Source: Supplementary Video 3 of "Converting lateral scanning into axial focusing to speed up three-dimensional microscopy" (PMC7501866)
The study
The authors build a remote-focusing method in which a laser scanned sideways over a stationary stepped or tilted mirror is refocused along the optical axis. They test it in light-sheet and two-photon microscopes on cells, fixed brain tissue and living zebrafish.

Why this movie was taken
It is a test of fast intravital imaging. The heart of a living 2.5-day-old zebrafish embryo, embedded in methylcellulose, is filmed in a single axial XZ plane by two-photon microscopy (920 nm, about 15 mW), with 12 kHz resonant refocusing from a mirror tilted by 5°. The embryo carries Tg(kdrl:EGFP), a vasculature marker, shown in grey: brighter means more EGFP signal. No treatment is given. Top panel: raw data. Bottom panel: the same view averaged over 30 heartbeat cycles. Frames were acquired at 45 per second (about 22 ms apart); the printed clock runs from 0 to about 400 ms over 19 frames. Scale bar 25 µm (the number above it is the time).

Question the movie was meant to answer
How does the labelled heart tissue in this cross-section move and change shape over time, and how do the raw and averaged views compare?

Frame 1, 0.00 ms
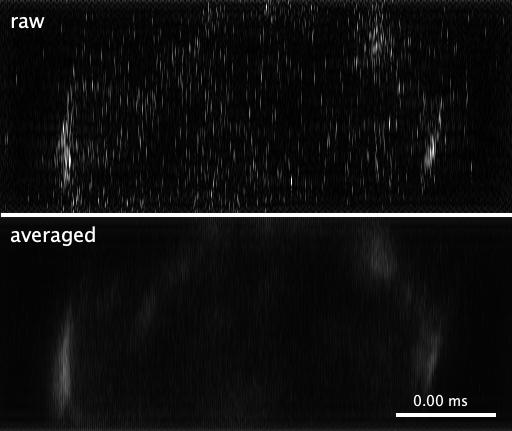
The heart of a 2.5-day zebrafish embryo is a two-chambered pump. A thin contractile myocardium surrounds an endocardial lining, with extracellular matrix (cardiac jelly) between them where it persists. The kdrl:EGFP reporter marks endothelial cells, so here it shows the endocardium rather than the muscle or the blood. Any wall motion we see is therefore the lining being carried by unlabelled myocardium and by blood pressure. At this age hearts typically beat two to three times per second, so the 400 ms clip should span roughly one cycle. The test is whether a single depth-wise section, refocused fast enough, can follow it.

At this moment the endocardium encloses a broad, dark space, most likely a chamber lumen filled with unlabelled blood. Its two side walls stand about 90 µm apart, and the averaged view links them through fainter lining that arches inward above, strongest on the right shoulder. A faint oblique band inside the left wall may be a fold or a second endocardial surface. The wide separation would suit a relaxed, filled chamber, but one frame cannot fix the phase or identify atrium versus ventricle. In the raw view few photons define the walls; averaging 30 beats recovers the weaker segments, provided the beats repeat closely.

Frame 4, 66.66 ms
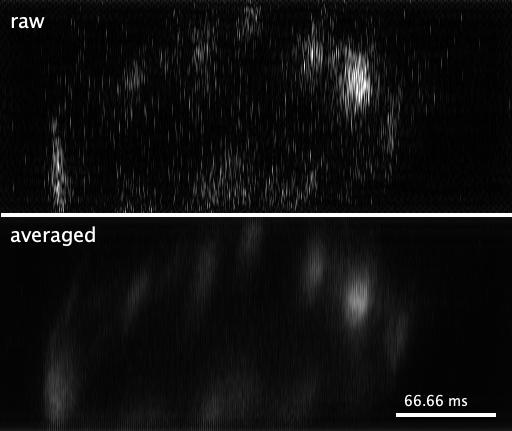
The chamber appears to be entering contraction, with unlabelled myocardium drawing its endocardial lining inward. The right wall moves in by about 10 µm over 67 ms. The left wall first slips outward and deeper by a few micrometres, then partly returns, so the heart also seems to shift or twist as the section narrows from about 92 to 84 µm.

The arched roof changes from a faint, smooth lining into separate patches, most clearly at 66.66 ms, and lining appears along the floor. This is far too fast for new GFP synthesis. In the same study's volumetric recordings, such patches are discrete endocardial cell bodies already present in the relaxed chamber, and contraction carries the near face some 20 µm deeper. So the beat is probably bringing existing cells into this fixed plane, although crowding as the sheet's area shrinks may add to them. The intense patch inside the right wall could have arrived the same way. The oblique band noted earlier now reads better as part of the roof.

The raw view shows the same main patches in a single beat, so averaging did not create them.

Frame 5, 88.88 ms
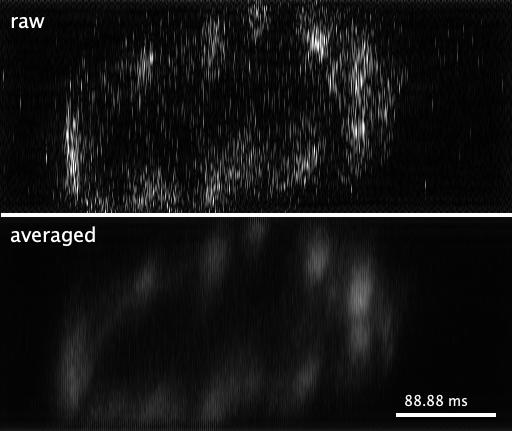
Contraction continues, and the pull now comes mainly from the left. The left endocardial wall moves inward by about 4 µm in 22 ms and the outer right wall by about 2 µm, narrowing the section from about 84 to 78 µm.

The lining is also carried bodily. The roof patches keep their order and much of their spacing while drifting rightward and upward, and the left wall and floor rise with them. The floor appears to rise slightly more than the roof, so the lumen is probably shortening in depth too. Unlabelled myocardium is probably squeezing the chamber as the beating heart shifts or twists. The patches' persistence suggests thicker endothelial cell bodies being transported.

Inside the right wall, the intense patch stretches along depth into two foci, seen in both views. Another piece of lining may have rotated into the plane, or the wall may be folding. With the floor now clearer, the endocardium outlines a nearly closed lumen.

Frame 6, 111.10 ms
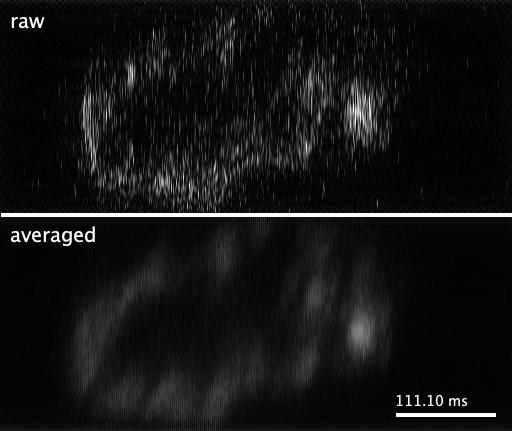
Contraction continues, but the two ends of the section now behave differently. The left endocardial wall moves inward by another 3-4 µm and rises about 6 µm, carrying the floor up with it, while the outer right wall shifts by only a micrometre or two. The left shoulder of the roof now joins the left wall as one oblique band in the average. The raw beat still resolves separate patches there, so averaging may smooth over small differences between beats.

On the right, lining that belonged to the roof now appears roughly 9-10 µm deeper, lining up with the floor patch to form an inner wall across the lumen. The two foci beyond it become one compact mass. Probably unlabelled muscle is folding or gathering the endocardium there, although tissue rotating through the fixed plane could look the same. The dark gap leaves a larger lumen, about 57 µm wide, and a small space beside it, which may be a neighbouring canal. In the same study's volumetric recordings, however, the near face of a single chamber sinks inside its deeper rim during contraction, which would give the same two layers without a second lumen.

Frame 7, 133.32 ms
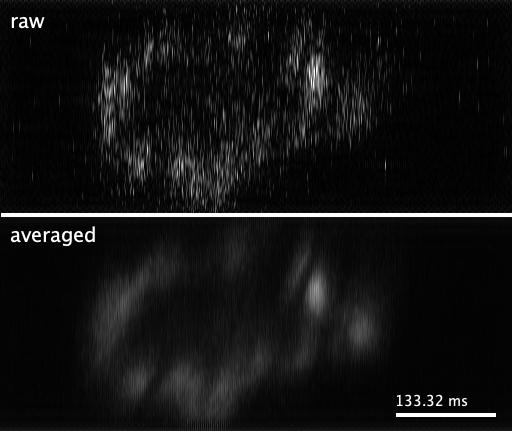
The larger lumen is still being squeezed, mainly from the left and at least as fast as before. The left endocardial wall moves inward by about 5 µm in 22 ms, while the inner wall on the right barely shifts, so this lumen narrows from roughly 57 to 52 µm. The left end of the floor follows inward and upward as a distinct patch, whereas the mid-floor forms a V whose point runs out of the section's lower edge. The lining may be buckling as unlabelled myocardium shortens unevenly around it, or the V may be a neck through which this lumen continues toward deeper endocardium; its end is not in view.

On the right, the compact mass dims almost in place while the upper inner wall brightens into an intense focus, with a short oblique strand beside it; both views show this exchange. It favours endocardium rotating through the fixed plane over the gathering I suggested earlier, though local thickening may add to the inner focus. These two foci, about 11 µm apart, could be facing linings of an atrioventricular canal, but no blood flow or valve motion is visible to confirm that.

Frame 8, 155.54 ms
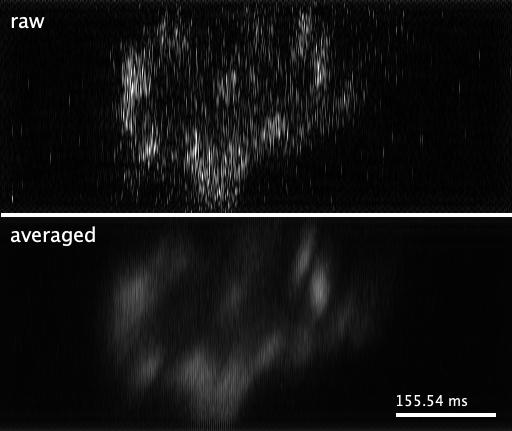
The larger chamber is still contracting, and a piece of lining now appears inside its lumen. The left endocardial wall moves inward by another 4-5 µm in 22 ms, while the inner right wall drifts outward by about 1 µm, so the lumen narrows to about 47-48 µm. The left floor patch follows inward and upward. The V's left arm swings toward its right arm while its point still runs off the section's lower edge, which fits either endocardium buckling or a neck being drawn narrower as unlabelled myocardium shortens around it.

A new patch of lining appears mid-lumen in both views as the mid-roof patch fades about 12 µm above it. The roof may be collapsing inward: in the same study's volumetric recordings the chamber's near face does sink during contraction. One step still cannot exclude another piece of endocardium entering the plane. Blood cells are unlikely, since kdrl marks endothelium.

Beyond the inner wall, the outer mass nearly vanishes in both views, leaving a faint band. This strengthens the case for tissue leaving the plane and weakens my earlier reading of the two foci as a canal's facing walls.

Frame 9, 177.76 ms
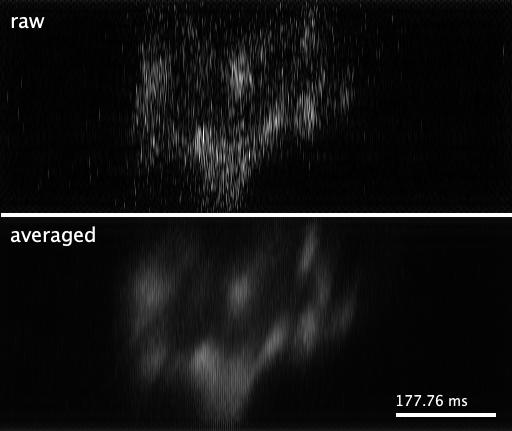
The larger chamber is still contracting, with no sign yet of refilling. The left endocardial wall moves inward by about 4-5 µm in 22 ms and rises slightly, while the inner right wall stays nearly still, so the lumen narrows from about 47 to 43 µm. The left floor patch moves inward much less, so the wall now stands almost directly over it. The V shifts rightward and upward with its left arm leading, as if the unlabelled muscle were still pulling mostly from the left.

The mid-lumen patch persists, becoming brighter and more compact in both views, so it is real lining rather than noise. It rises by 1-2 µm with its surroundings instead of sinking, which weakens my suggestion of a collapsing roof; endocardium moving into the plane, or a fold gathering, fits better.

On the right, the intense inner focus fades while a faint patch about 10 µm deeper brightens. Different parts of the inner wall are probably passing through this fixed section as the heart twists.

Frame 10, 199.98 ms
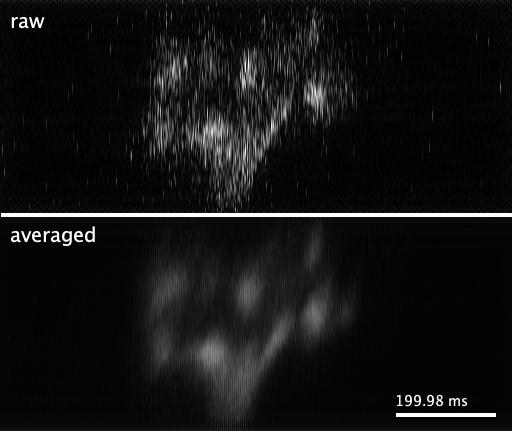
The larger chamber is still contracting, with no sign of refilling. The upper left endocardial wall moves inward by about 5 µm in 22 ms and the inner right patch drifts outward by about 2 µm, so the lumen narrows by roughly another 3 µm. Much of the remaining lining, including the mid-lumen patch, shifts rightward by about 2 µm, so the heart is being displaced as well as squeezed.

The left wall now leans over its lower patch, which rises about 3 µm but moves inward only half as far as the wall above. The V's left shoulder rises by nearly 2 µm while the mid-lumen patch keeps its depth. Unlabelled muscle is probably shortening the chamber in depth too, though tilting could contribute.

The V's right arm becomes a thinner, straighter strand in both views, perhaps endocardium pulled taut or turned edge-on to this plane. Beyond it, the inner right patch rises about 4 µm and becomes compact and brighter, as the strand above it fades. This again fits lining rotating through the section.

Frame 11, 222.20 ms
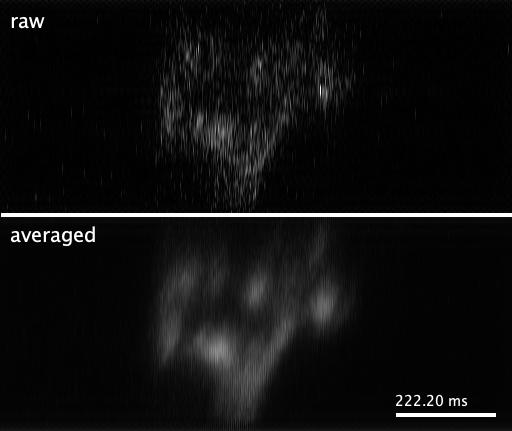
The larger chamber may be nearing the end of its contraction, because the squeeze is slowing while the heart is still displaced. The upper left endocardial wall moves inward by about 3-4 µm, but the inner right patch moves outward by about 2 µm, so their separation falls by only 1-2 µm in 22 ms. The mid-lumen patch and the V's lower part shift the same way by about 2 µm. None of the lining shows a clear return stroke, so refilling has not visibly begun.

The lower left patch and inner right patch each rise about 2-3 µm, while the V still runs off the lower edge of the section, so any lift of its point cannot be seen. In the average, the left wall's two patches merge into one oblique band. The V's right arm fades somewhat in the average but keeps nearly the same width, about 5 µm, so there is no clear sign that it is being stretched further.

The whole raw lining looks dimmer, but the average does not, so GFP loss is not indicated. The mid-lumen patch keeps nearly the same brightness and depth in the average, so it remains in the plane and is simply carried along with the heart.

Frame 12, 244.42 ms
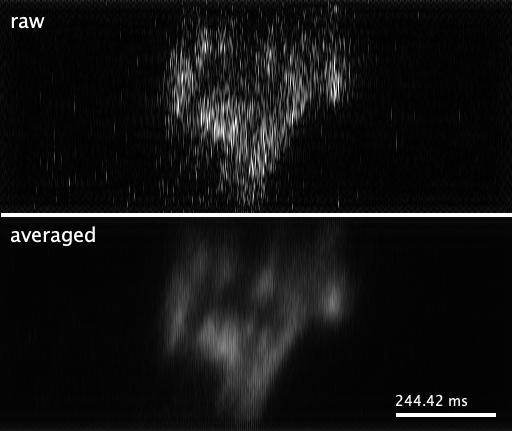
The larger chamber is probably near the end of its contraction, since its endocardium is now carried along more than squeezed. The left wall's lower part moves inward by about 2-3 µm in 22 ms, but the inner right patch moves outward by almost as much, leaving their separation nearly unchanged. The mid-lumen patch and the V's lower part shift the same way by about 2 µm, so whole-heart displacement explains most of the motion, and refilling is still not visible.

The lining does not move rigidly. The left wall rises about 4 µm in the average and 6-7 µm in the raw beat, against 1-2 µm for the inner right patch and about 2 µm for the floor patch. Unlabelled muscle may still be shortening or twisting that side, though a different stretch of endocardium could have entered the plane. The mid-lumen patch rises 2-3 µm and dims by about a fifth in the average, probably as part of it leaves the plane.

The raw lining and its background brighten together while the average hardly changes overall, so the raw change is not a GFP change; the previous raw dimming was probably display scaling. Fainter strands now fill the space between the V's arms, so more than one layer of endocardium may lie there.

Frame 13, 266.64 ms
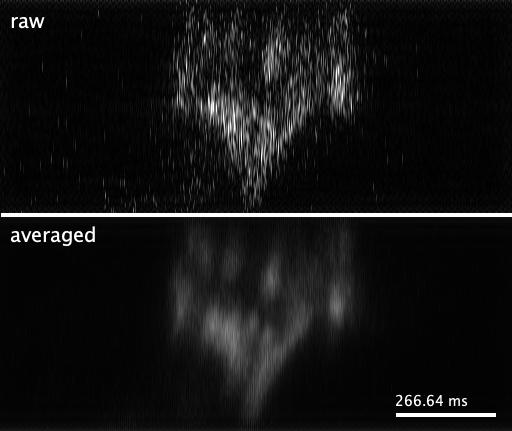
The larger chamber seems to be held near its narrowest while the heart still shifts and tilts. The left endocardial wall and inner right patch both move the same way by about 1-1.5 µm in 22 ms, so their separation barely changes, and neither squeezing nor refilling is evident at this level.

Vertical motion is graded across the lining. The floor patch rises about 2-3 µm and the mid-lumen patch about 1 µm, while the right patch stays level or sinks slightly. The left wall rises by a similar 2-3 µm in the average but not in the raw beat, and it dims in both views, so part of its apparent rise could be tissue leaving the plane. Probably the heart is tipping within the section.

The floor patch now runs into the V's left arm as one oblique band, and a short strand stands just inside the right arm in both views, so the V probably holds more than one layer of lining. The mid-lumen patch becomes more distinct in both views, so it is probably moving back into the plane.

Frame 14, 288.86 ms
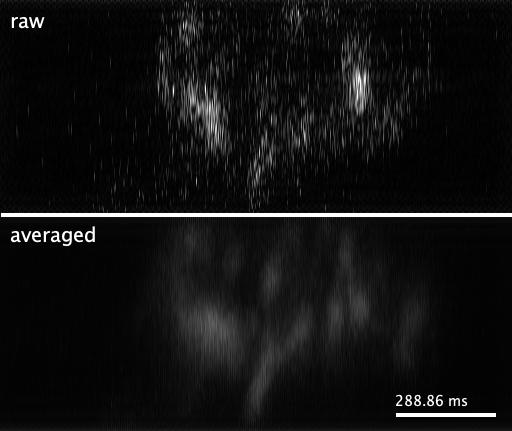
The larger chamber has probably begun relaxing and refilling. In 22 ms, the left endocardial wall moves outward by about 4 µm and the inner right patch outward by about 5 µm the other way, widening their separation from about 40 to 48 µm. This reversal is faster than the preceding squeeze, as expected if unlabelled muscle releases its tension while entering blood pushes the lining apart, though flow itself is not visible.

The floor band follows the left wall by about 5 µm, but the V's right strand and tip barely move, so the V splits open and its fold is probably undone. Endocardium also reappears beyond the inner right patch, perhaps the outer lining returning to the plane.

The views now disagree. The raw beat has one compact inner right patch, while the average shows two, at about the old and new positions, and keeps the mid-lumen patch that the raw view has nearly lost. Beats probably differ slightly in when relaxation starts, so averaging blends two phases.

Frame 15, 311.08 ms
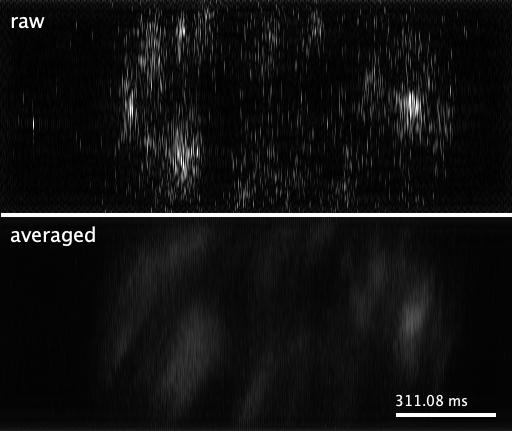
The larger chamber is now expanding rapidly, which strengthens the case for relaxation and refilling. In 22 ms the left endocardial wall moves outward by about 8-9 µm and the inner right lining by about 3-4 µm the other way, widening the lumen from about 48 to 60 µm. This outpaces both the previous step and the whole squeeze, as expected if unlabelled myocardium has let go and inflowing blood is stretching the lining.

The floor patch travels outward by about 7 µm and also 8-9 µm deeper, so the chamber is regaining depth. The V's right strand fades and sinks toward the bottom, and the mid-lumen patch is lost in both views, leaving an open lumen. The contraction fold has probably unfolded, though some tissue may have left the plane.

On the right, the intense signal passes from inner to outer lining, which brightens nearly in place in the average. This supports the outer lining's return to the plane. The averaged left lining is faint and smeared, probably because small timing differences between beats matter most when the wall moves fast.

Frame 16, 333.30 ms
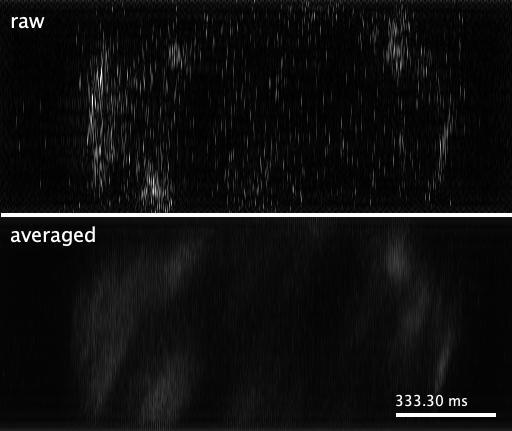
The chamber is still filling fast, and its endocardium is returning toward its starting shape. The left wall moves outward by another 8 µm or so in 22 ms, with no slowing yet. The floor patch travels outward by about 7 µm and again 8-9 µm deeper, close to the edge of the section. The span from the left wall to the outermost right lining is now about 87 µm, against about 92 µm at the start.

On the right, inner lining seems to have moved about 6 µm outward and 8 µm up to become a shoulder patch, while the intense outer patch fades and a thin strand marks the outer wall. In the average these line up as one arc, roughly reversing the rearrangement seen at 111 ms. Relaxing myocardium and incoming blood are probably unfolding the lining, though rotation through the plane could contribute.

The raw left wall is thin and the averaged one broad, which again fits beat-to-beat timing differences.

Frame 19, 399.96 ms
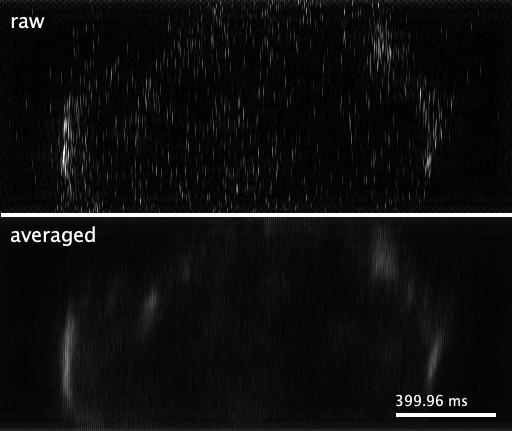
The larger chamber finishes its fast expansion and settles into a filled, nearly still state. The left endocardial wall moves outward by another 6-7 µm in the first 22 ms, then by only about 1 µm over the remaining 44 ms. Probably the relaxed wall has neared its filled size and inflow no longer stretches it much.

The right shoulder and outer wall drift the same way by about 2-4 µm, so part of this motion is whole-heart displacement. The floor lining sinks out at the section's lower edge, while the oblique band inside the left wall moves about 6 µm outward and 9 µm deeper, restoring nearly the opening arrangement.

The outer span is again about 92 µm. The slow drift has almost, but not quite, reached the opening position, so the first frame probably follows this one and a cycle takes about 420 ms, or 2.4 beats per second. Squeezing occupied much more of it than the main re-expansion, about 90 ms. Ventricular wall relaxation is also faster than contraction in other 2-5-day zebrafish embryos (PMC2291041).

The averaged walls sharpen once motion stops, supporting beat-to-beat timing differences as the earlier blur's cause. The raw view shows the same walls but barely resolves the roof.

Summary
The embryonic heart pumps by contracting its myocardium, which is unlabelled here. kdrl:EGFP marks the endocardial lining, which muscle and blood pressure move passively. At 0 ms the lining encloses a broad, open space about 92 µm across, probably a filled chamber, perhaps with part of a neighbouring canal.

The right wall moves in first, by about 10 µm over 67 ms, while the whole section shifts. The left wall then does most of the squeezing, at about 4-5 µm per 22 ms, and thin arcs give way to separate patches. The larger lumen narrows from roughly 57 µm at 111 ms to 52 µm at 133 ms and about 40 µm by 244-267 ms. The floor forms a V from 133 ms, its point running off the section's lower edge, and late in the squeeze the whole heart is also displaced and tilts.

At 289 ms the walls reverse. The lining spreads quickly, the V opens, and the floor drops. By about 355 ms expansion is nearly complete, and by 400 ms the opening arrangement has almost returned. One cycle therefore takes about 420 ms, or 2.4 beats per second.

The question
The movie answers this partly. It clearly shows endocardium in one section narrowing, shifting, changing shape and re-expanding within a cycle (0, 133, 200, 289 and 400 ms). Raw single beats show the main walls and patches, including the V and mid-lumen patch at 200 ms, so averaging did not create them. Averaging recovers faint roof and shoulder lining (0 and 400 ms) but blurs fast phases: at 289 ms it shows two inner right patches where the raw beat has one. Overall raw brightness jumps between frames, probably through display scaling, and does not report GFP.

A single plane cannot separate deformation from tissue passing through it. In the same study's volumetric recordings the chamber's near face sinks roughly 20 µm as it contracts and its outline also moves sideways by tens of micrometres, so much of the patch exchange here may be tissue crossing the plane. Without muscle or blood labels, chamber identity and flow remain unknown.

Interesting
1. The endocardium narrows over about 200 ms but re-expands mainly within 90 ms. Ventricular relaxation is also faster than contraction in other 2-5-day embryos (PMC2291041). Another chamber's contraction could drive the filling, or elastic cardiac jelly could recoil, as proposed for vertebrate embryonic heart tubes (PMC6463132). The timing is fairly certain; the cause is not. Myocardial and red-cell reporters imaged together would help, as would softening the jelly.

2. The floor forms a V that opens on relaxation. The lining may buckle as muscle shortens around it, and embryonic chick endocardium does fold as it collapses (PMC6463132). But the V may instead be a neck toward deeper lining, an early trabecula or a tilted surface, since its end is never in view. Confidence in a true fold is low to moderate. Deeper gated volumetric imaging with a myocardial label would separate these; altering cardiac jelly would test whether the matrix governs buckling.

3. Averaging blurs the lining most around 289-333 ms, and the walls sharpen once still. Relaxation onset may vary between beats, but imperfect alignment at 22 ms sampling could do the same. Confidence in a biological cause is low. Comparing the 30 raw cycles, then imaging faster with an independent electrical or calcium signal, would test it.

